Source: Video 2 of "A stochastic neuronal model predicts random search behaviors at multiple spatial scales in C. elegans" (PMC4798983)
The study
The authors track single adult hermaphrodite worms searching on a bare agar surface without food, measure velocity along the worm's own track at high resolution, and use it to study how locomotory states (forward, reverse, pause) are controlled.

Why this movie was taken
It is one of four example clips illustrating changes of locomotory state. One worm, apparently wild type (the caption does not give the genotype), crawls on a foodless plate. The dark spot at mid-body is ink painted on for tracking, about 40 µm wide; there is no fluorescence. A motorized stage moves continuously to keep the spot near the centre, so the worm's travel must be judged against the background: white streaks there are segments of its earlier track. The worm is paused when the spot is stationary relative to the streaks. The authors' state label is at upper left. The sequence is shown at normal speed and slowed about 5 times (label at upper right). Original recording about 30 frames per second; no clock or scale bar; head and tail are not labelled.

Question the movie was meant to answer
How does the worm's movement along its track change over time, and does its locomotory state change?

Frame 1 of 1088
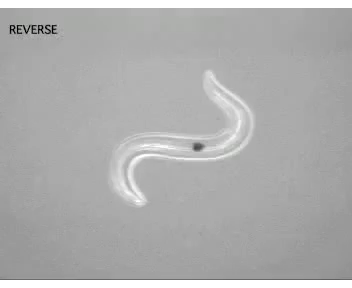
This adult hermaphrodite crawls on its side by passing dorsoventral bends along its body. Four longitudinal strips of body-wall muscle work against a pressurised, elastic cuticle: cholinergic motor neurons contract one side while GABAergic neurons relax the other, and the agar's grip turns the travelling bend into thrust. From other work, B-type motor neurons, driven mainly by AVB and PVC, carry bends from head to tail for forward travel. A-type neurons, driven mainly by AVA, AVD and AVE, send them from tail to head for reversal. The two command groups compete, and a pause could reflect low or balanced drive to both. Without food, the worm switches among these states as it searches; the experiment asks when and how it switches, using the ink spot's velocity along the track.

The authors score the worm as reversing here, so the backward circuit is presumably dominant. Its posture fits active crawling: two strong, opposite bends flank a nearly straight, ink-marked midbody, meaning opposite muscle sides are shortened in the two halves. A single posture cannot give wave direction or speed, though, and a paused worm can hold the same shape. The two ends also cannot be confidently told apart yet, so the reversal rests on the label until movement is seen.

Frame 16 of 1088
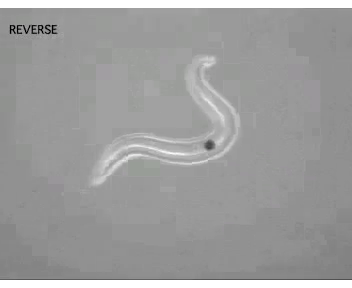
The worm is actively reversing: its bends travel along the body from the upper end toward the lower end, so thrust carries it upper end first. The ink spot advances along the midbody into the adjacent bend, closing much of the gap to that bend's crest. Meanwhile a new, opposite hook forms at the leading tip, and the old hook at the trailing end opens out. With the label, this supports calling the leading end the tail and the trailing end the head, which the first frame could not resolve. The fairly smooth threading of the body through its own bends suggests good grip on the agar with little slip.

Underneath, A-type motor neurons are probably relaying a tail-to-head wave under AVA-dominated drive, starting each new dorsoventral alternation near the tail. The unwinding head hook is best explained as the previous bend running off the front. Independent head steering could contribute. There is no sign of a pause or a switch to forward.

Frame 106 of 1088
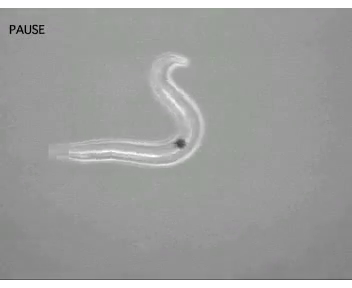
The worm stops reversing and enters a pause early in this interval. Over the first half second the ink spot advances roughly two more of its own widths tailward into the midbody bend, and the tail hook deepens. The wave then stalls for about 2.5 s: the large midbody bend and tail hook persist, while the spot creeps back toward the head by about one and a half of its widths, far too slow for sustained forward crawling. The background offers no clear streak to measure against, so "pause" rests on the label and the nearly frozen bends.

The head stays active, swinging past straight to the opposite side and then back in line. This strengthens its identification as the head and means that independent steering probably contributed more to the earlier unwinding than I suggested. In other work, SMD and RMD motor neurons drive such head bends.

AVA drive has probably fallen without AVB taking over, or the two are balanced. The held bends could reflect persistent motor tone, or simply agar grip and surface tension resisting elastic recoil.

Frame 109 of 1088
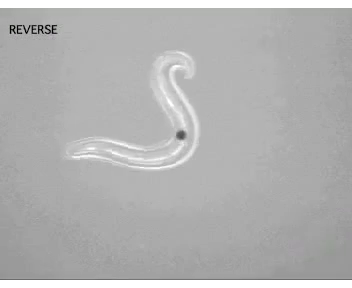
The worm leaves the pause by reversing again rather than switching forward. The ink spot moves tailward through the midbody bend and onto the limb leading to the tail, by more than its own width within about 0.1 s, while the head end is drawn in behind it and the tail hook curls tighter. The main bend now sits farther headward along the body, as expected of a tail-to-head wave.

The tail hook deepens on the side to which it was already bent, so the wave continues from roughly where it stalled. A-type motor neurons have probably regained effective AVA-dominated drive, with the stored bends giving the wave a starting phase; tail contraction alone would not explain the spot's advance. The head end also arches gently and dips at its tip, which could be the arriving wave or independent steering.

The restart is abrupt. The image brightens sharply at its onset, but the spot advances in successive frames and not in one jump, so the speed is the worm's own. The pause therefore interrupted backward travel without committing the worm to forward travel.

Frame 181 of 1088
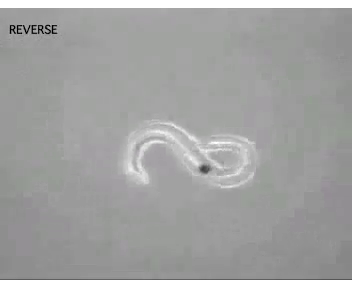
The worm keeps reversing without a visible stop, completing roughly another three quarters of an undulation. Its pace is not constant: it is fastest in the first few tenths of a second, falls to about half, then recovers. The tail hook present at the restart becomes a broad bend that the ink spot enters, crests and leaves tailward, and this bend ends up in the head half. The old midbody bend meanwhile runs off the head. This strengthens the case for a tail-to-head wave, probably relayed by A-type motor neurons under sustained AVA-dominated drive.

The tail has alternated sides: its tip first turns out of the old bend, then curls into a loop so tight that it meets or overlaps the body just headward of the spot. The muscles on the loop's inner side have probably contracted strongly while GABAergic neurons relaxed the outer side. Such a deep bend could steer the reversal sharply, and the tip's contact with the body might add mechanosensory feedback, but neither effect is shown yet. The small kink at the head tip could be steering or the arriving wave.

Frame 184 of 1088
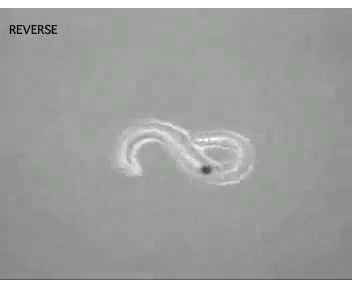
The worm keeps reversing through the tight tail loop, with no sign of a pause or of a switch to forward. The bends shift together while the stage keeps the ink spot nearly centred. Relative to them, the spot slips tailward by less than its own width, farther from the head-half bend and closer to the far turn of the loop. The head tip is drawn a little way up into that bend, so both ends of the body fit the same backward travel with little obvious slip.

The tail still meets or overlaps the body just headward of the spot, so this contact has not visibly stopped the reversal so far. Any mechanosensory feedback from it has not yet produced a change of state, although the interval is too short to rule out a delayed effect. AVA-dominated drive to the A-type motor neurons probably continues unchanged.

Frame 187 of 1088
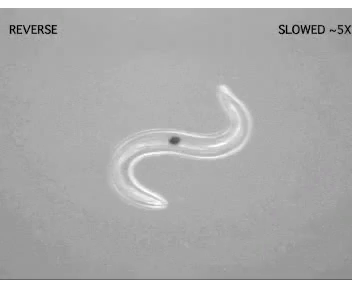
The worm has not uncoiled its tail loop within three frames. The clip has restarted as the roughly fivefold-slowed replay, so this posture belongs to the same reversal and says nothing about how the loop resolved. The body again holds two strong, opposite bends on either side of a nearly straight, ink-marked midbody. The head hook is tighter and the ink spot lies farther from the tail-side bend than in the first frame, so the replay begins a little earlier, about a quarter of a second in real time, than the normal-speed pass did.

That first pass therefore showed the worm going from reverse to pause and back to reverse, with no forward run. This fits a lapse in effective backward drive that ended with the A-type motor neurons, probably under AVA, re-engaged rather than handing over to AVB and the B-type neurons.

The end identified earlier as the tail, beyond the bend farther from the spot, looks the more slender, which weakly supports that assignment. The replay should show how gradually the wave stalls and restarts, but apparent speeds must be scaled up about fivefold.

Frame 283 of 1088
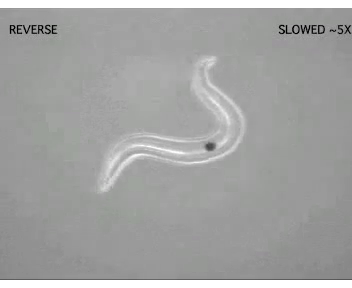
The worm is reversing but already losing speed before any scored pause. The ink spot keeps advancing tailward toward the crest of the tail-side bend, but its gain falls steadily, to roughly half by the end of the interval, about 0.6 s in real time. The decline is smooth, suggesting that effective AVA-dominated drive to the A-type motor neurons may wane rather than switch off. Changes in bend shape or mechanical load could also contribute, and the bend is an imperfect landmark because the agar offers no clear streak.

The tail still starts a new half-wave: its tip extends out of the old bend and, late in the interval, hooks to the opposite side. The head unwinds and sweeps outward at a steady or slightly rising rate while the midbody slows. That mismatch makes independent head steering, perhaps by SMD and RMD motor neurons, likelier during the reversal itself, in addition to the old bend running off the front.

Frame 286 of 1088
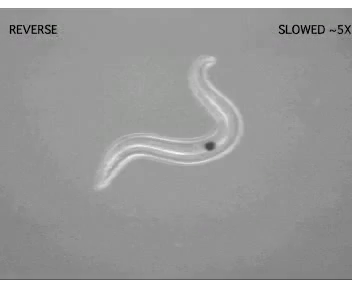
The worm is still reversing, so the slowing described in the last note has not yet become a pause. The ink spot gains roughly a fifth of its width on the crest of the tail-side bend. The head tip is drawn slightly up toward its own bend, so both halves of the body fit the same backward travel with little slip. The newest bend, just behind the hooked tail tip, becomes slightly more pronounced, suggesting that A-type motor neurons near the tail are still starting the next half-wave under residual AVA-dominated drive.

The head's movement here looks more like being pulled backward than an outward steering sweep, so this step gives no new support for independent steering.

In the slowed replay this is probably only one original frame, about 30 ms, and the image refreshes with it. It therefore shows direction, but cannot tell us whether the worm is still decelerating.

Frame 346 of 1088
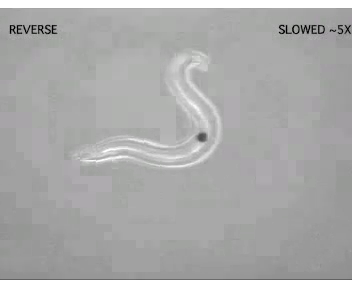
The worm is still reversing, but the approach to the pause continues: its midbody slows while its ends stay active. Over about 0.4 s of real time the ink spot gains about two of its own widths on the outer edge of the tail-side bend. The gain is only modestly larger in the first half, and the clearest drop comes in the last tenth of a second. This extends the earlier deceleration, and a gradual fall in effective AVA-dominated drive remains a likely cause. Part of the late slowing could be geometric, because the spot is rounding into a bend used as its own landmark.

The tail hook deepens and its tip curls back toward the body, so A-type motor neurons near the tail are probably still building the next half-wave. The head straightens progressively and swings fastest at the end, just as the midbody slows. Backward pull through the bend should slow along with the midbody, so this restores support for independent head steering, perhaps by SMD and RMD neurons. Image blockiness makes both tips' finest shape unreliable at the end.

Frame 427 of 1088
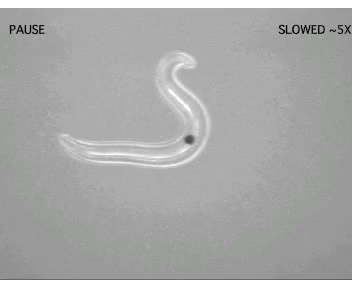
The worm's midbody comes to rest as the authors' pause begins, while its head actively changes sides. Over about 0.5 s of real time the large midbody bend and the tail hook keep nearly the same shape. The ink spot gains a last fraction of its width tailward, stops about 0.1 s in, as the label changes, then drifts headward by rather more than half its width, much too little for a forward run. After the gradual slowing, this fits a decline in AVA-dominated drive until it no longer moves the wave, without an effective takeover by AVB. An active brake is also possible: in other work the RIS neuron halts locomotion while the body keeps its posture and muscle tone [PMC6736843].

The head, meanwhile, flattens its arch, passes straight and turns up at the tip on the other side, mostly in the first half. Elastic recoil could straighten it, but bending past straight probably needs fresh contraction. With the midbody still, backward pull cannot explain the swing, so this is the clearest support yet for independent head steering, probably by SMD and RMD neurons. It could also be an attempted forward wave, but no bend spreads to the midbody.

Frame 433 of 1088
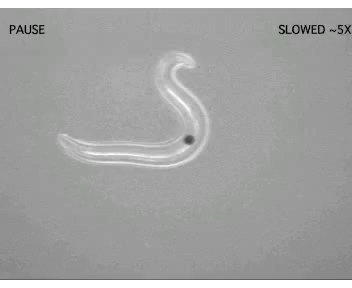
The worm remains paused, with no visible travel and no bend moving along the body. The ink spot keeps its place in the midbody bend, the tail hook stays closed to the same degree, and the head stays extended with its tip still turned up. The tiny differences at both tips come with an image refresh, so they are not evidence of steering or of a new wave.

Only about 40 ms of real time passes, so the stillness shows that neither circuit is visibly moving the body at this moment, but not that the slow headward drift or the head swing has ended. The held bends remain compatible with persistent motor-neuron tone, probably without a propagating wave, or with agar grip and surface tension resisting elastic recoil. Nothing here yet foreshadows the return to reversal seen in the normal-speed pass.

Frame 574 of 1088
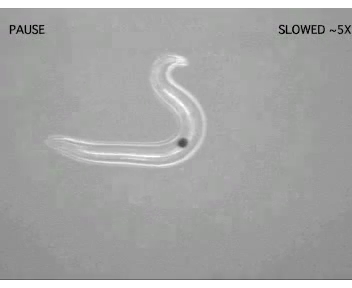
The worm stays paused for almost another second of real time, but creeps slightly headward. The ink spot slides round the midbody bend toward the head by about three quarters of its width, roughly 30 µm. Ordinary forward crawling in the same study's forward clip covers about six times that distance in the same time. The tail tip is drawn a little into its hook, so the creep seems to involve the rear half as well. This confirms that the earlier headward drift had not ended, though the two main bends largely persist and no new bend reaches the midbody. Weak AVB drive to B-type motor neurons could cause it, but so could slow elastic relaxation as AVA drive fades.

The head holds its upturned tip for about the first three quarters, then begins to swing back, nearly straightening its tip by the end. Because the midbody barely moves, head control again looks separate from travel. Relaxation and cuticle recoil could suffice for this return, without opposing SMD or RMD drive.

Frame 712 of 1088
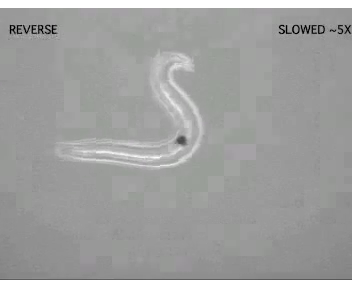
The worm resumes reversing at the very end of this interval, after its head has already begun to withdraw. For the first half the pause continues: the head finishes swinging back into line with the body, the tail hook stays nearly fixed, and the ink spot's headward creep almost dies away. Over the next 0.3 s or so the head draws back and arches gently, its tip dipping. The length from tip to spot shrinks by about a tenth, although the spot has not yet moved tailward, so backward pull by the midbody cannot explain it. Head muscles may co-contract on both sides; foreshortening by a slightly lifted head is also possible. The early withdrawal also makes an arriving tail-to-head wave an unlikely cause of the arch, an explanation I left open in the normal-speed pass.

Only then does the spot slip tailward, by less than its width, while the tail tip curls farther along its hook. This is probably A-type motor neurons resuming the stalled wave under AVA drive. The movement begins just before the authors' label changes, and blocky image detail at the switch limits its exact timing.

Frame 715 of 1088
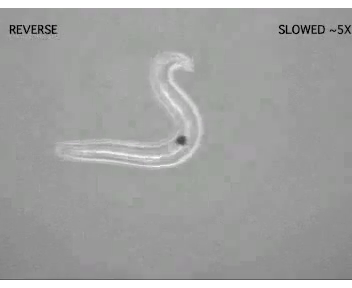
The worm is still scored as reversing, but its body does not visibly advance over this step. The ink spot keeps its place inside the midbody bend, the tail hook is no tighter, and the drawn-in head lies in the same line. Only about 20 ms of real time passes, less than one original frame interval, so this stillness neither shows a renewed stall nor tells us how fast the restarted wave is moving.

The image does become less blocky without shifting the body outline, so the posture reported at the restart was not a compression artefact. The worm therefore begins this second reversal with the bends it held through the pause largely intact. This fits A-type motor neurons, probably under renewed AVA drive, picking up the wave from its stored shape, but the coming frames must show whether the bends now travel headward along the body.

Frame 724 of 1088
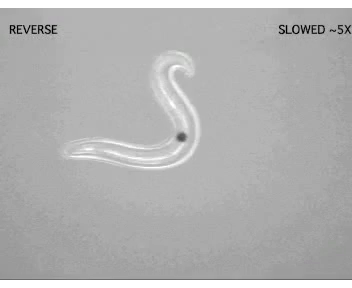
The worm is now visibly travelling backward, which the last step could not show. Over roughly 0.06 s of real time, the ink spot gains most of its own width toward the tail-side bend, a speed near 0.5 mm/s, and the head tip is drawn in behind it. The midbody bend shifts headward along the body, and the tail tip curls a little deeper on the same side. Both halves therefore move together, as expected if A-type motor neurons, probably under renewed AVA drive, are pushing the stored wave onward from where it stalled rather than building a new one. The advance continues after the image refreshes, so the refresh alone cannot explain it.

The head's arch also deepens as its tip dips. It curves opposite to the midbody bend approaching from behind, so that bend's arrival cannot directly produce it. Head muscles, probably driven by SMD and RMD neurons, more likely shape it while the body pulls the head backward.

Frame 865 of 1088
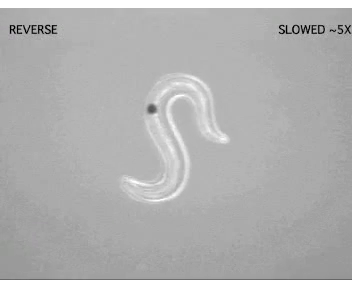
The worm sustains its second reversal for about 0.9 s of real time without stopping, but not at an even pace. The ink spot climbs out of the midbody bend and up to the shoulder of the tail-side bend, gaining about seven of its own widths, or very roughly 0.3 mm. It moves fastest in the first 0.25 s, near 0.4 mm/s, then settles to about half that for the rest of the interval. The restart is therefore a burst that eases into slower, steady backward crawling, perhaps because AVA-dominated drive is strongest at its onset; load on the bends could also contribute. The two bends keep nearly constant spacing while the body threads through them, so grip on the agar is probably good.

The old tail hook opens into a broad bend as the tail extends out of it, and from about midway the tail tip turns to the opposite side. A-type motor neurons are therefore probably starting a fresh half-wave, no longer just finishing the stored one.

The head's opposite arch is carried toward the tip and lost, and the head then joins the bend arriving from midbody. The wave running off the front probably explains this, with no separate steering needed.

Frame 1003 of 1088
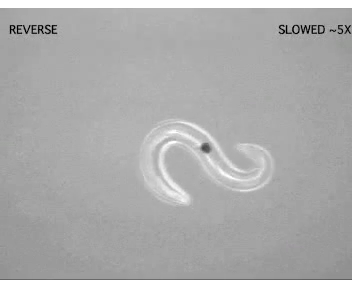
The worm sustains its second reversal for another 0.9 s or so of real time, carrying the half-wave begun at the tail into full expression. The ink spot goes over the crest of the main bend and down its tail-side limb, gaining roughly seven to eight of its own widths. Its pace stays low for the first 0.3 s, then rises by about half, to roughly 0.3–0.4 mm/s, and largely holds. That bend therefore passes into the head half, with no sign of the gradual slowing that preceded the pause, so AVA-dominated drive is probably maintained and may strengthen.

The tail tip turns to the new side early, then curls steadily into a deep hook aimed back toward the body. It has not yet touched it, so this is probably the loop from the normal-speed pass still forming, and contact cannot explain its onset. In other work, A-type motor neurons, including DA9 near the tail, generate their own rhythm [PMC5780044], which could start this bend.

The head loses its old bend, straightens midway, then joins the main bend, consistent with the wave running off the front.

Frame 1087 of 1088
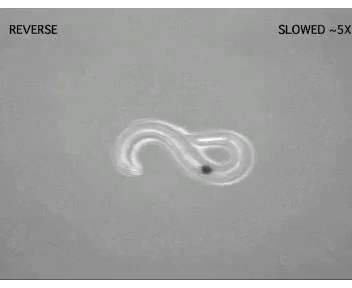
The worm closes its tail loop and keeps reversing to the end of the clip. Over about 0.55 s of real time the tail tip curls in until it meets the body beside the ink spot, roughly midway. The spot then moves a further one to two of its widths tailward round the loop, while the tip appears to lie against or across the body farther headward. Contact therefore follows the tail bend rather than starting it, and does not stop the reversal within about 0.3 s. Advance is at most slightly slower than before, so AVA-dominated drive to the A-type motor neurons probably persists.

This loop belongs to the tail during backward travel, unlike the omega turn of other work, where the head bends deeply, often after a reversal. The head is drawn up into the main bend as its tip kinks inward, through the arriving wave or SMD/RMD steering.

The replay confirms reverse, pause, reverse: backward drive lapsed and recovered without a forward run.

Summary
The worm crawls by passing dorsoventral bends along its body, with muscle on one side contracting as the other relaxes. In other work, AVB and B-type motor neurons drive head-to-tail waves for forward travel, while AVA and A-type neurons drive tail-to-head waves for reversal. Neural activity is not visible here.

The normal-speed pass (frames 1–184, about 6 s) is repeated about five times slower (187–1087), starting about a quarter of a second earlier. The times below are real time, estimated from the replay. The worm reverses for about 1.2 s, its midbody slowing as the tail hook deepens. It is scored as paused for about 2.5 s (frames 359–708). The main bends persist, the midbody creeps headward by about one and a half spot widths (roughly 60 µm) and the head swings independently. The worm then resumes reversing with its old bends largely intact, sustains the wave for about 2.7 s and curls its tail into a loop that meets the body (1087). Backward drive probably lapsed and recovered without forward drive taking over.

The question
The worm's locomotory state changes twice, from reverse to pause and back to reverse, with no forward run. Backward movement slows from about 0.4 to 0.15 mm/s (frames 187–346) and stops as the pause is scored (359). A headward creep of about 0.03 mm/s follows and nearly dies away (359–690). Reversal restarts in a burst of about 0.4 mm/s (about 697–765), falls to about half (780–900), rises again to 0.3–0.4 mm/s (905–1003) and is at most slightly slower as the tail loop closes (1087).

The movie answers clearly that the state changes and in what order, and the replay confirms the first pass. It answers only partly for velocity. No clear background streak was available, so motion was judged against the worm's own bends and scaled by the spot; the speeds are approximate and would miss slip. Head and tail were inferred from movement. One worm cannot show how often such pauses occur or what controls them.

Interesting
1. The worm takes about a second to slow into the pause but reaches full reverse speed within about 0.2 s of restarting (187–359 versus 697–724). Backward drive may wane slowly, then re-engage past a threshold. Confidence is moderate: both passes show the burst, but they are copies of one event. Track-based velocity aligned to many transitions, with AVA calcium imaging, would test this.

2. The head draws back and arches about 0.3 s before the midbody moves (about 645–697). Head circuits may receive the reversal command first, or the movement may be incidental or a slight lifting of the head. Confidence is moderate for the order and low for the cause. Imaging RMD, SMD and AVA together, and silencing the head motor neurons, would separate these.

3. The worm resumes its wave from nearly the bends it held for about 2.5 s (359 versus 715). Motor tone or proprioceptive feedback may store wave phase, or agar and surface tension may simply hold the shape. In other work, activating the RIS neuron stops locomotion while posture and muscle tone persist [PMC6736843], so an active stop is one candidate. Confidence is high for the posture and low for the mechanism. Imaging RIS and muscle calcium or briefly inhibiting motor neurons during pauses, on agar and in fluid, would help distinguish them.

